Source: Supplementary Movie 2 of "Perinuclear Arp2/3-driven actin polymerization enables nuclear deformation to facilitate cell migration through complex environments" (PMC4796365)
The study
The authors film immature dendritic cells, grown from mouse bone marrow, as they migrate in microfabricated channels with narrow constrictions and in other settings, and test which parts of the cytoskeleton matter for getting the cell and its nucleus through tight spaces.

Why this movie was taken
It accompanies the drug tests, showing cells on a flat (2D) glass coverslip, without channels, at several doses of latrunculin A, a drug that depolymerises actin filaments. Cells come from LifeAct-GFP mice: green marks actin filaments. Red is Hoechst, marking DNA and so the nucleus; yellow is where green and red overlap. Four panels: top left control (DMSO, the solvent), top right 50 nM latrunculin A, bottom left 100 nM, bottom right 250 nM. Low-resolution time-lapse (20x objective, binning 2). The printed clock is hours:minutes and runs from 00:00 to 03:18, over about 100 distinct frames. Scale bar 30 µm.

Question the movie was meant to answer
How do the movement, shape and actin signal of dendritic cells on glass compare between control and each dose of latrunculin A?

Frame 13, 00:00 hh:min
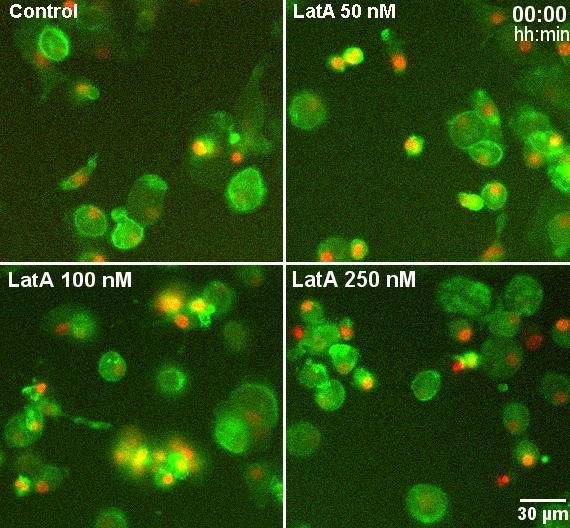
Immature dendritic cells patrol tissue and sample antigen, crawling by continually remodelling actin. Known from other work, Arp2/3-nucleated branched filaments build lamellae, macropinocytosis depends on dynamic actin polymerisation, and formin-built linear filaments drive a faster mode in channels [PMC9581539]; a contractile actomyosin cortex holds the cell's shape and helps bring up the rear and the nucleus. Latrunculin A binds actin monomers and keeps them from polymerising, so filaments that turn over are not replaced. The opening card gives more than six hours of treatment and a fibronectin-coated surface, so filament loss should already be established and cells can adhere. The graded doses ask how much filamentous actin these cells need to spread, polarise and move when no channel confines them.

At this first time point, control cells have a well-assembled actin cortex, with LifeAct outlining several rounded cells. One has gathered actin into a cap at one end with its nucleus near the other, suggesting front-rear polarity; a neighbour extends a rounded protrusion, and another is spindle-shaped. At 50 nM, some cells keep distinct cortical rims and a few are elongated. At 100 nM, most are round, though one thin, actin-containing process persists. At 250 nM, nearly all are round and many have diffuse or patchy LifeAct with a weaker rim, consistent with sustained filament loss, although the same cells are never seen untreated.

Small, compact cells with intense Hoechst, present at every dose, could be dying, loosely attached or simply rounded. One frame cannot tell, and motility can't yet be judged.

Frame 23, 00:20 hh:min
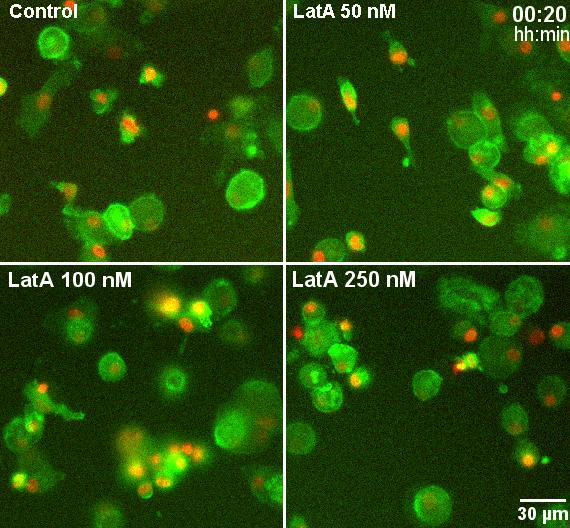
Motility persists in control and at 50 nM, is scarcer at 100 nM and nearly absent at 250 nM. In control, small Hoechst-bright cells shift by tens of micrometres while alternating between compact and elongated shapes, so many of them are crawling rather than dying. A large spread cell moves too: it slides out from against a round neighbour behind a broad lamella, its nucleus covering about 26 µm between 00:10 and 00:16. Fully rounded large cells stay put, though one extends an irregular actin-containing edge and its neighbour loses its rounded protrusion.

At 50 nM, one compact cell sends out processes in opposite directions by 00:12, then its nucleus moves about 22 µm toward one, leaving the other as a thin tail. Enough filament assembly and, presumably, contraction remain for polarisation.

At 100 nM, the thin process shortens and thickens, while its owner's faint nucleus moves nearly 20 µm out by 00:10 and back by 00:20; the bright nucleus beside it stays still and probably belongs to a neighbour. A small cell emerges from a piled-up cluster, but most isolated cells stay in place. At 250 nM, cells remain round with little displacement, yet LifeAct patches and rims still rearrange. One LifeAct-poor pair of nuclei crosses about 110 µm in six minutes and must be drifting. LifeAct does not fall at any dose, as expected after long treatment.

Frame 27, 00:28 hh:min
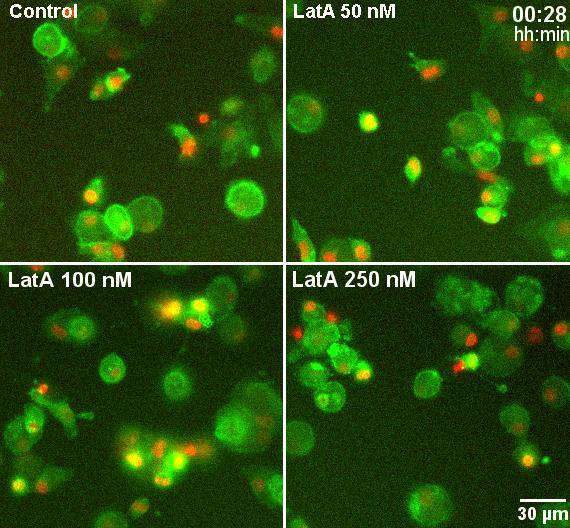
Cells at 50 nM crawl in visible steps: a LifeAct-positive process swells at its tip, then the nucleus follows. Three isolated cells advance about 16–27 µm this way, two mostly by 00:24 and the third between 00:24 and 00:28. One of these processes had been a tail before 00:20, so a trailing end can be re-used as a front. Two cells then become compact, while the third stretches its nucleus and leaves a branched process behind. The pulling is probably actomyosin contraction between an adherent tip and the cell body, though myosin isn't labelled.

Control cells move at similar or greater speed and readily change direction. One turns and travels about 40 µm, its nucleus near the front and a LifeAct-rich portion trailing. The spread cell that left its round neighbour moves its nucleus about 20 µm back toward it, then pauses.

At 100 nM, the process widens and branches as its owner's faint nucleus moves about 14 µm toward it, so protrusion there does become translocation; the bright nucleus alongside stays put. The small cell that left the cluster moves another 10 µm or so. At 250 nM, cortical patches still rearrange and a large cell becomes more compact, but displacement remains slight and rims persist.

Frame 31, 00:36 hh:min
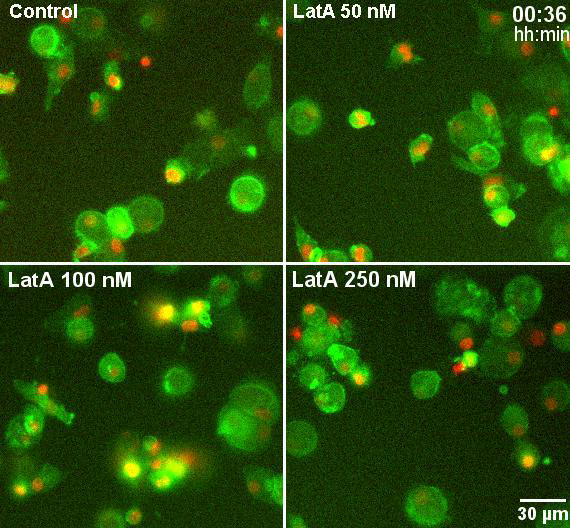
Actin assembly in the 50 nM cells still supports crawling, and a trailing end again becomes a front. The branched process left behind by one cell lengthens until 00:32 while its nucleus barely moves; a swollen tip then forms and the nucleus jumps roughly 22 µm that way by 00:36. A second cell sends out a short process, then advances about 17 µm in two minutes. This strengthens the protrude-then-pull reading; contraction remains inferred.

A control cell covers about 20 µm in two minutes, nucleus near the front and a LifeAct-rich rear trailing in spikes, probably adhesive retraction fibres. The rear then retracts, and the cell rounds, sidesteps and stalls. A Hoechst-bright, LifeAct-poor object moves even faster and probably drifts, so some fast small objects are not crawling.

At 100 nM, the branched cell straightens into a spindle with arms at both ends, and its faint nucleus turns back by about 10 µm, so the cell is reversing rather than held still. The small cell that left the cluster stretches its nucleus and trails a thin process, but slows. At 250 nM, patches and outlines still remodel without net travel.

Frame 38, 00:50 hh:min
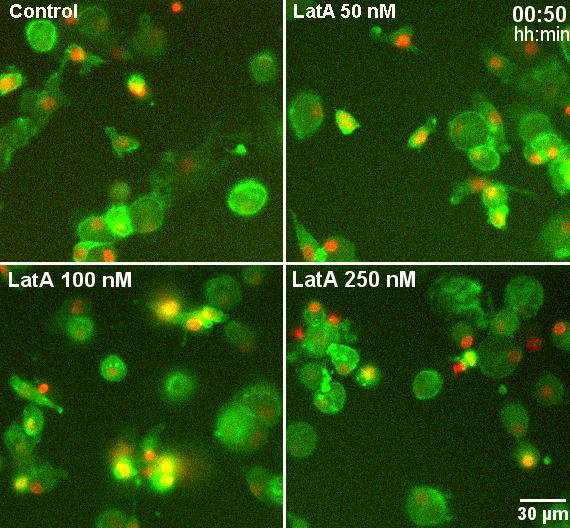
Control cells crawl whether compact or spread, whereas fully rounded ones stay put. A large, spread cell pushes out and withdraws a ruffling margin while its nucleus follows steadily, about 23 µm in 14 minutes; another advances a broad front by a similar distance and leaves a thin trailing process. Broad lamellae like these are probably Arp2/3-driven. A compact cell runs much faster, up to roughly 13 µm/min, then doubles back, so its polarity is quickly reset. A LifeAct-poor, Hoechst-bright object jumps as this cell passes, perhaps pushed or carried.

At 50 nM, one cell's nucleus first moves about 17 µm away from a lengthening process with a swollen tip, then returns about 20 µm toward it between 00:46 and 00:50. Two others protrude in changing directions and gain little net ground, suggesting that force generation survives better than a stable front.

At 100 nM, the spindle's faint nucleus travels about 19 µm to the opposite end by 00:40 and rests there, while the arm it left narrows; this is a change of polarity, not a standstill. At 250 nM, a large cell's LifeAct gathers into coarse folds and neighbouring cells change outline without net travel, so actin remodelling remains uncoupled from locomotion.

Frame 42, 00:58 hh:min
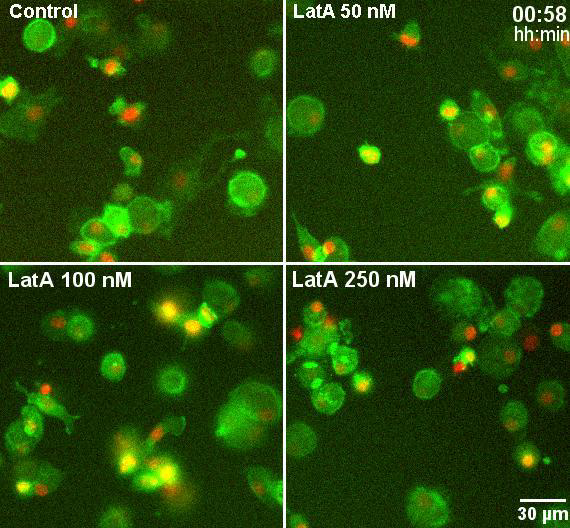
Cells at 50 nM still move fast over short runs, nearly as fast as control, so the loss at this dose is probably in persistence rather than peak speed. One compact cell runs about 20 µm in two minutes, then stops against a large round cell; another extends a LifeAct-rich end, moves its nucleus over 20 µm and rounds up by 00:56. A third threads its nucleus about 20 µm past rounded neighbours as one process disappears.

Control also moves in bursts: a compact cell almost stalls while its nucleus stretches and bends, then jumps about 17 µm in the last two minutes. A spread cell withdraws its long process and opens a broad, ruffled margin, suggesting repolarisation.

At 100 nM, the spindle forms branched arms at both ends and its nucleus leaves the end where it had rested, moving about 17 µm, nearly all after 00:52. A clustered cell turns and fans out its protrusion, then its elongated nucleus follows by several micrometres, so protrusion is coupled to nuclear movement in more than one cell at this dose. At 250 nM, folds soften and patches rearrange, but cells stay round and in place.

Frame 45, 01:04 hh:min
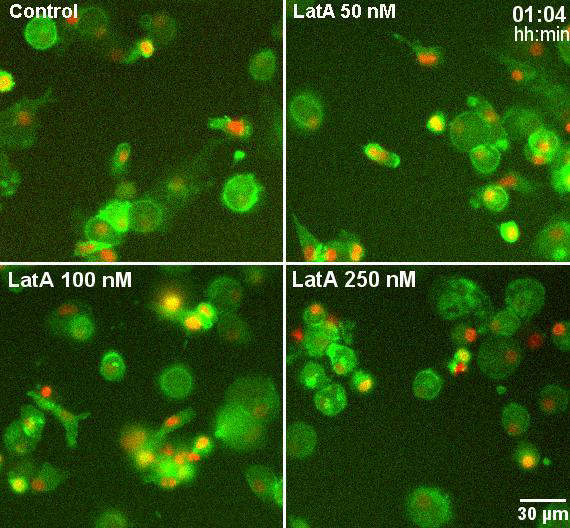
Control polarity is fast and rapidly re-oriented. One compact cell runs nearly 70 µm in six minutes, about 8–14 µm/min on a zigzag path, its nucleus near the front, sometimes stretched crosswise, and a LifeAct-rich rear following. A second stretches a long process for two minutes, then runs over 20 µm away from it while the process shortens. Not every process tows the nucleus, then: this one was a retained rear or a losing front.

At 50 nM, one cell does advance by protruding: a small process appears, the nucleus stretches toward it, and the cell shifts about 16 µm, leaving a thin tail. Another bulges on one side, then the other, and elongates with little travel, supporting an unstable front.

At 100 nM, the clustered cell's nucleus moves about 12 µm further toward its protrusion, so slow translocation persists. The spindle loses, then regrows, a fork as its own faint nucleus advances another 11 µm along the body, while the bright nucleus beside it stays put and so belongs to a neighbour. Cells at 250 nM stay round and in place.

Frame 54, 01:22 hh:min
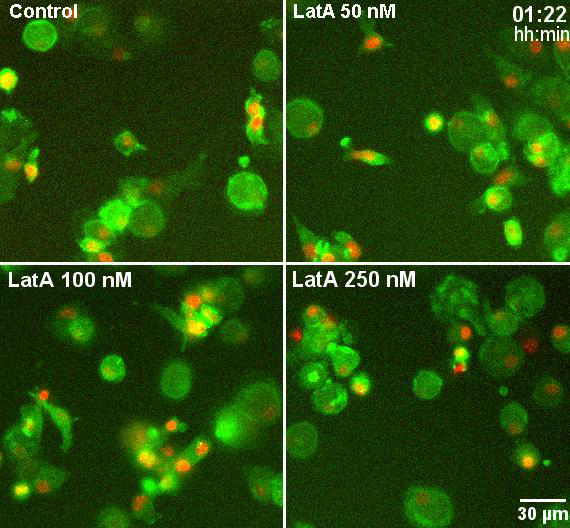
Control cells turn polarity into travel by releasing their rears. The spread cell near the cluster holds a long LifeAct-positive process, then draws it in by about 25 µm after 01:08 as its nucleus moves roughly 13 µm the other way. Another spread cell loses its pointed process while its nucleus shifts nearly 30 µm away from it. These processes are probably trailing adhesions being detached and retracted. A compact cell moves little for six minutes, covers about 35 µm in four, then abuts another.

At 50 nM, one cell runs about 35 µm in eight minutes, toward where its thin process lay, then wavers. Another slides past a round neighbour by about 30 µm and returns, while a third repeatedly rounds and elongates in place, again suggesting unstable fronts.

At 100 nM, the spindle's nucleus rests near one end, while a thin arm keeps its hold at the other. Cells string out from the cluster's edge and broad processes emerge from another group, so slow dispersal continues, while the clustered cell that had protruded rounds up. At 250 nM, one cell gathers LifeAct into a bright central focus by about 01:06, but actin remodelling still produces no crawling.

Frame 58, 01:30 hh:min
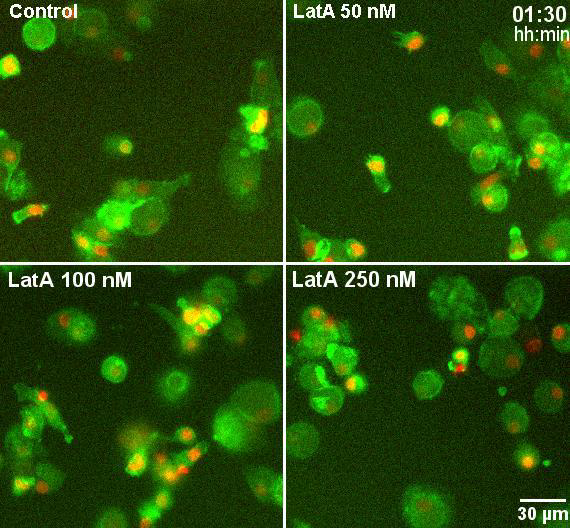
Control dendritic cells switch between rounded and spread states within minutes. A large cell with a strong LifeAct rim becomes pear-shaped, gathers actin at the pole facing two compact cells, then by 01:28 is broad and dim, as if its cortex relaxed and it flattened onto the surface; defocus could add to the dimming. A compact cell runs about 20 µm in four minutes, turns sharply, then partly doubles back. The spread cell by the cluster shortens its process by roughly 15 µm as its nucleus moves away, again fitting rear retraction.

At 50 nM, one cell shows protrude-then-pull clearly: a swollen-tipped process appears at 01:24, then the nucleus advances about 25 µm that way by 01:28, with spikes trailing behind. The isolated spindle instead rounds and protrudes elsewhere, gaining little.

At 100 nM, the spindle branches again as its nucleus starts back by about 8 µm from the end where it had rested, while a small cell shifts about 10 µm. At 250 nM, the central LifeAct focus becomes an eccentric bar against a neighbour; these bright masses are mobile, but their cell stays put.

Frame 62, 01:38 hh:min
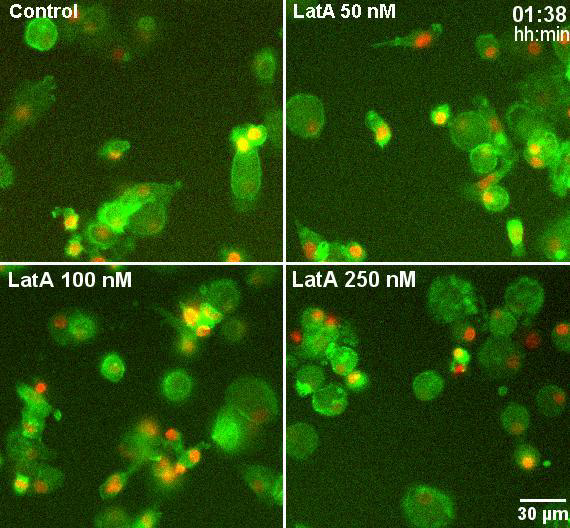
Dendritic cells at every dose up to 100 nM can still couple actin protrusion to nuclear movement, with differing steadiness. In control, a spread cell first pushes out a narrow lobe, which fans into a broad, dim lamella with a ruffled edge; its nucleus follows about 30 µm in eight minutes. The large flattened cell regains a sharp LifeAct outline and narrows, so that spreading was brief. A compact cell runs about 20–25 µm in four minutes, stalls against a neighbour, then backs away.

At 50 nM, one cell repolarises: a process extends opposite its former one, then the nucleus jumps about 17 µm in two minutes to where the tip lay. Another starts one way, stretches its nucleus, then reverses, turning its former front into a thin tail, again suggesting unstable polarity.

At 100 nM, one cell leaves a cluster, its nucleus moving nearly 20 µm with a process trailing. The spindle draws in its long arm as its nucleus moves about 13 µm toward the opposite end by 01:34, so it too translocates. At 250 nM, patches rearrange without travel.

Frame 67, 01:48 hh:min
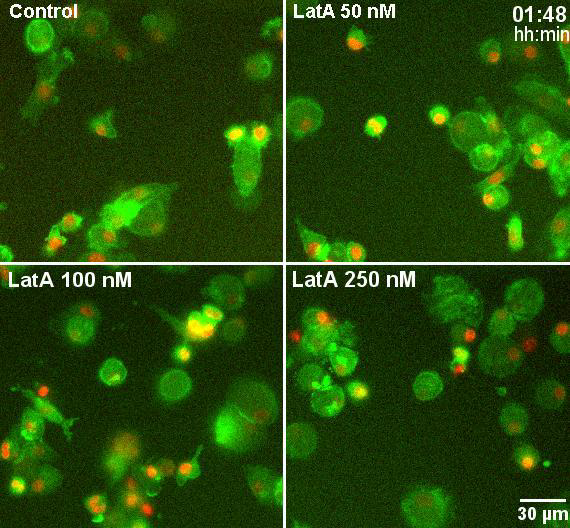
Cells at 50 nM again turn a trailing process back into a front. The cell whose former front had thinned into a tail now swells that tail's tip, lengthens it by 01:42 as the nucleus stretches, then throws the nucleus over 30 µm toward the tip by 01:44 before stalling and rounding. That tail was therefore not simply a spent rear. Stored tension and sudden release of the opposite end probably power the jump. A neighbour rounds up and stays put.

In control, the spread cell moves more smoothly, its nucleus shifting about 20 µm in ten minutes as the lamella breaks into narrower lobes and the rear shortens. Compact cells meet, pull apart and change shape.

At 100 nM, the spindle rebuilds a long, forked arm and keeps another opposite while its nucleus creeps back about 9 µm, as if two fronts compete without a lasting winner. One clustered cell holds still, then shifts its nucleus about 12 µm between 01:44 and 01:46, so translocation can be abrupt; another nucleus advances steadily, about 26 µm over the whole interval. At 250 nM, a large cell's LifeAct folds spread and rearrange, but cells still don't crawl.

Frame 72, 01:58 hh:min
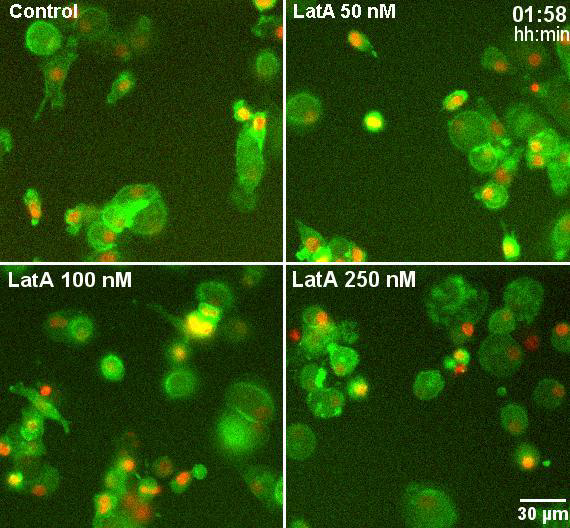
Control cells still resolve competing protrusions into one travelling axis. An isolated compact cell forms several short lobes by 01:52, then narrows to a single axis with a swollen, trailing LifeAct-positive tail. It covers roughly 30–40 µm, fastest in the last two minutes, perhaps as that rear lets go. A spread cell's broad rear thins into strands as its nucleus moves roughly 14 µm away, though strands that remain attached may still become a front. In the cluster, a pointed process is drawn in and its owner rounds.

At 50 nM, one compact cell waits, elongates, then shifts about 12 µm by 01:58. Another grows a thin process but its nucleus stays, so polarisation there hasn't yet become travel.

At 100 nM, the spindle loses its terminal fork and its nucleus hovers near mid-body. A small cell's thin process swells into a round LifeAct-positive tip, joined to the body by a narrow neck and free of Hoechst, much like the swollen tips at 50 nM. One nucleus slides about 20 µm around a round neighbour; its weak LifeAct leaves crawling uncertain.

At 250 nM, folds coarsen and patches rearrange, still without net travel.

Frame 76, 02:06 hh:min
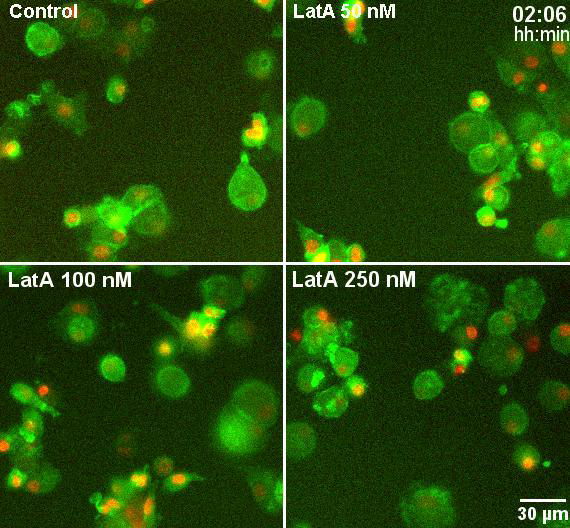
Dendritic cells can re-use a trailing side as a front in control as well as under low latrunculin. The control spread cell's nucleus moves about 23 µm by 02:02, back toward its own trailing strands. A large neighbour withdraws from two compact cells into a teardrop with a strong LifeAct rim and a thin neck, probably a last adhesion under cortical tension. Another compact cell travels about 40 µm.

At 50 nM, the cell whose process had brought no travel now pulls through: its tip swells by 02:00, the nucleus follows about 25 µm, and it rounds up by 02:04. An isolated compact cell that had stayed round since about 01:40 is gone from its place by 02:00. Smooth, round cells appear and vanish between frames at the same time, probably drifting unattached, and it may be one of them.

At 100 nM, the spindle draws its nucleus and most of its LifeAct about 12 µm toward one end, another reversal of polarity. The small cell takes its swollen tip into the body by 02:02 as the nucleus shifts some 9 µm that way, then swells the opposite side and comes back, so its fronts alternate too. At 250 nM, patches rearrange without crawling.

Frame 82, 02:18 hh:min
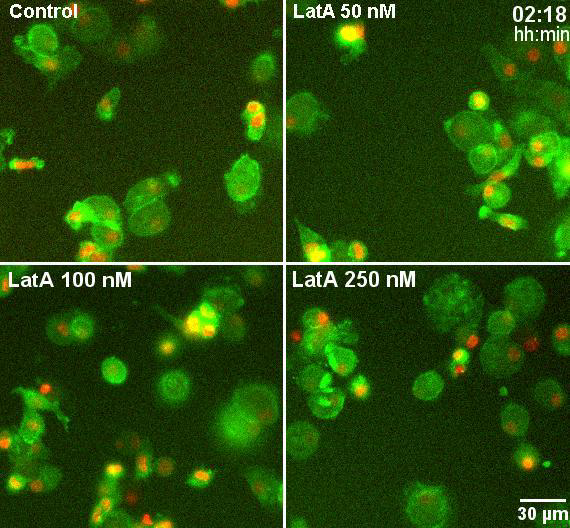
Cells at 100 nM can still run the whole protrude-then-pull cycle. A small isolated cell swells the tip of its process by 02:10, then its nucleus advances about 12 µm toward it by 02:12, and the cell is compact by 02:16. The spindle re-forks at both ends while its nucleus creeps back about 8 µm.

In control, the spread cell's nucleus covers roughly 27 µm in six minutes, then stops at the border of a large round cell. Ruffled LifeAct-positive margins then open on both sides of that neighbour, so the cell seems to spread around or beneath it rather than simply being blocked, though the neighbour itself may be spreading. The teardrop cell absorbs its neck while its body shifts slightly toward it, so the adhesion probably pulled the cell in rather than letting go. A LifeAct-poor nucleus moves about 30 µm/min, probably drifting.

At 50 nM, one cell takes up its swollen process as its nucleus moves that way, pauses, then elongates with a LifeAct-rich knob at the opposite end. A bright, smooth round cell lodges against the isolated crawling cell, which holds it without leaving. At 250 nM, LifeAct patches rearrange without crawling.

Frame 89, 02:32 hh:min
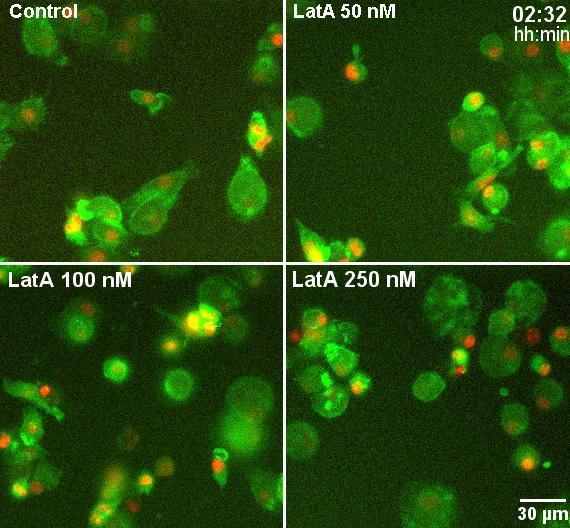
Control dendritic cells can break contact with neighbours and repolarise within minutes. One leaves its round partner after 02:24 with a broad, dim, spiked margin, its nucleus travelling about 35 µm by 02:32; the partner is left oval, with a blunt process of its own. An isolated compact cell turns in place, then runs about 25 µm, LifeAct-rich front leading and a thin tail behind, so actin doesn't always concentrate at the rear. The teardrop's neck re-forms because its body moves away while its tip stays put, so that attachment probably persisted.

At 50 nM, the knobbed end proves to be a front: the nucleus jumps about 15 µm to it by 02:20, and the cell later flattens with pointed processes. Another cell, parting from the round cell lodged against it by 02:26, sends out a process, threads a stretched nucleus about 30 µm into it and leaves a knobbed tail.

At 100 nM, a small cell shifts about 10 µm, then stalls with a LifeAct ring at one end, perhaps a ruffle or macropinocytic cup. The spindle loses its forks as its nucleus moves about 12 µm toward one end after 02:22. At 250 nM, folds coarsen and one rim grows diffuse, without crawling.

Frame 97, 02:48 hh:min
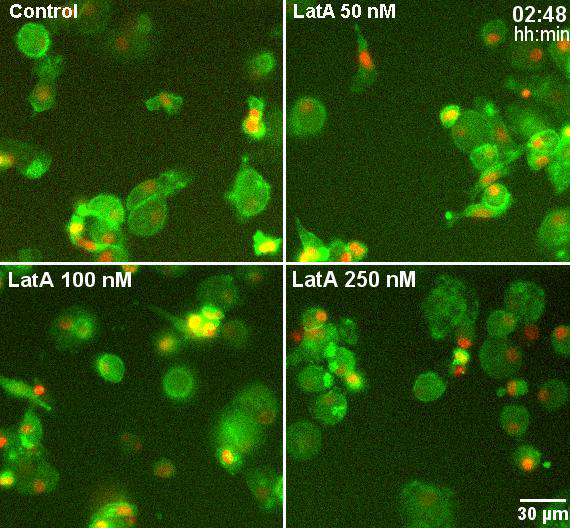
Control cells let neighbours shape their paths. Compact cells squeeze around large round ones, their nuclei bending along the contact, then reverse. A spread cell thrusts out a long lobe by 02:40, narrows it, and moves its nucleus about 16 µm that way. The oval cell it had left rounds up with a sharp LifeAct rim, probably through cortical tension.

At 50 nM, one cell advances its nucleus about 19 µm into a branching process by 02:46, then gives back half as the opposite end broadens, suggesting competing fronts.

At 100 nM, a small cell moves about 20 µm into a cluster. Another loses its LifeAct ring, consistent with a transient ruffle or cup. The spindle's nucleus rests at one end while a thin arm stays attached at the other.

At 250 nM, a small LifeAct-positive cell that has just entered the field shifts about 23 µm between 02:32 and 02:42. It stays round and its nucleus faces a different way in almost every frame, so it is probably rolling or drifting rather than crawling. It lodges beside a LifeAct spot that has been there since the start, so the spot isn't a process of this cell. Its neighbours only rearrange their patches.

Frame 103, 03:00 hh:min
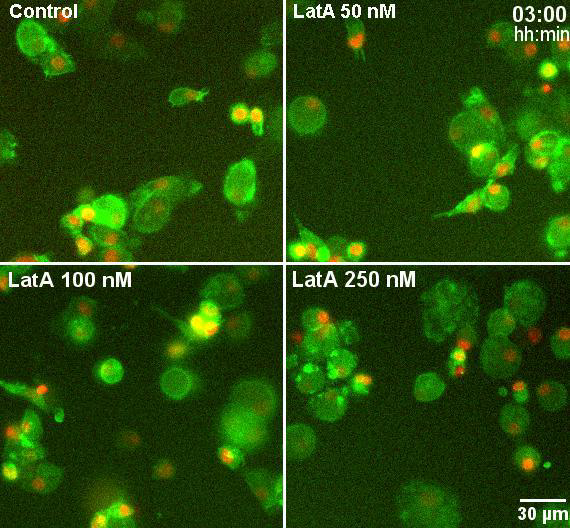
Cells at 50 nM still generate strong pulls, but these keep reversing. The isolated spindle moves its nucleus about 15 µm away from a lengthening, thinning tail by 02:54, then throws it back about 24 µm along that path by 03:00, mostly after 02:56. Another advances its nucleus about 20 µm into its knobbed process by 02:52. It then forms a LifeAct-rich knob opposite and gives up over half that gain, fitting competing anchored ends under tension. A compact cell also skirts a large neighbour for about 30 µm.

In control, an isolated compact cell resolves several lobes into one axis and travels about 18 µm, a small ruffled front ahead of its nucleus. Another joins the cluster and crosses a large cell's outline within ten minutes. Two bright cells in contact part. The teardrop absorbs its neck while shifting that way.

At 100 nM, the spindle's nucleus, at rest near one end since about 02:32, leaves it in the last two minutes, moving about 9 µm as the far arm's tip swells. At 250 nM, the rounded newcomer stays lodged beside the static LifeAct spot, as expected of a cell that drifted in and cannot crawl on.

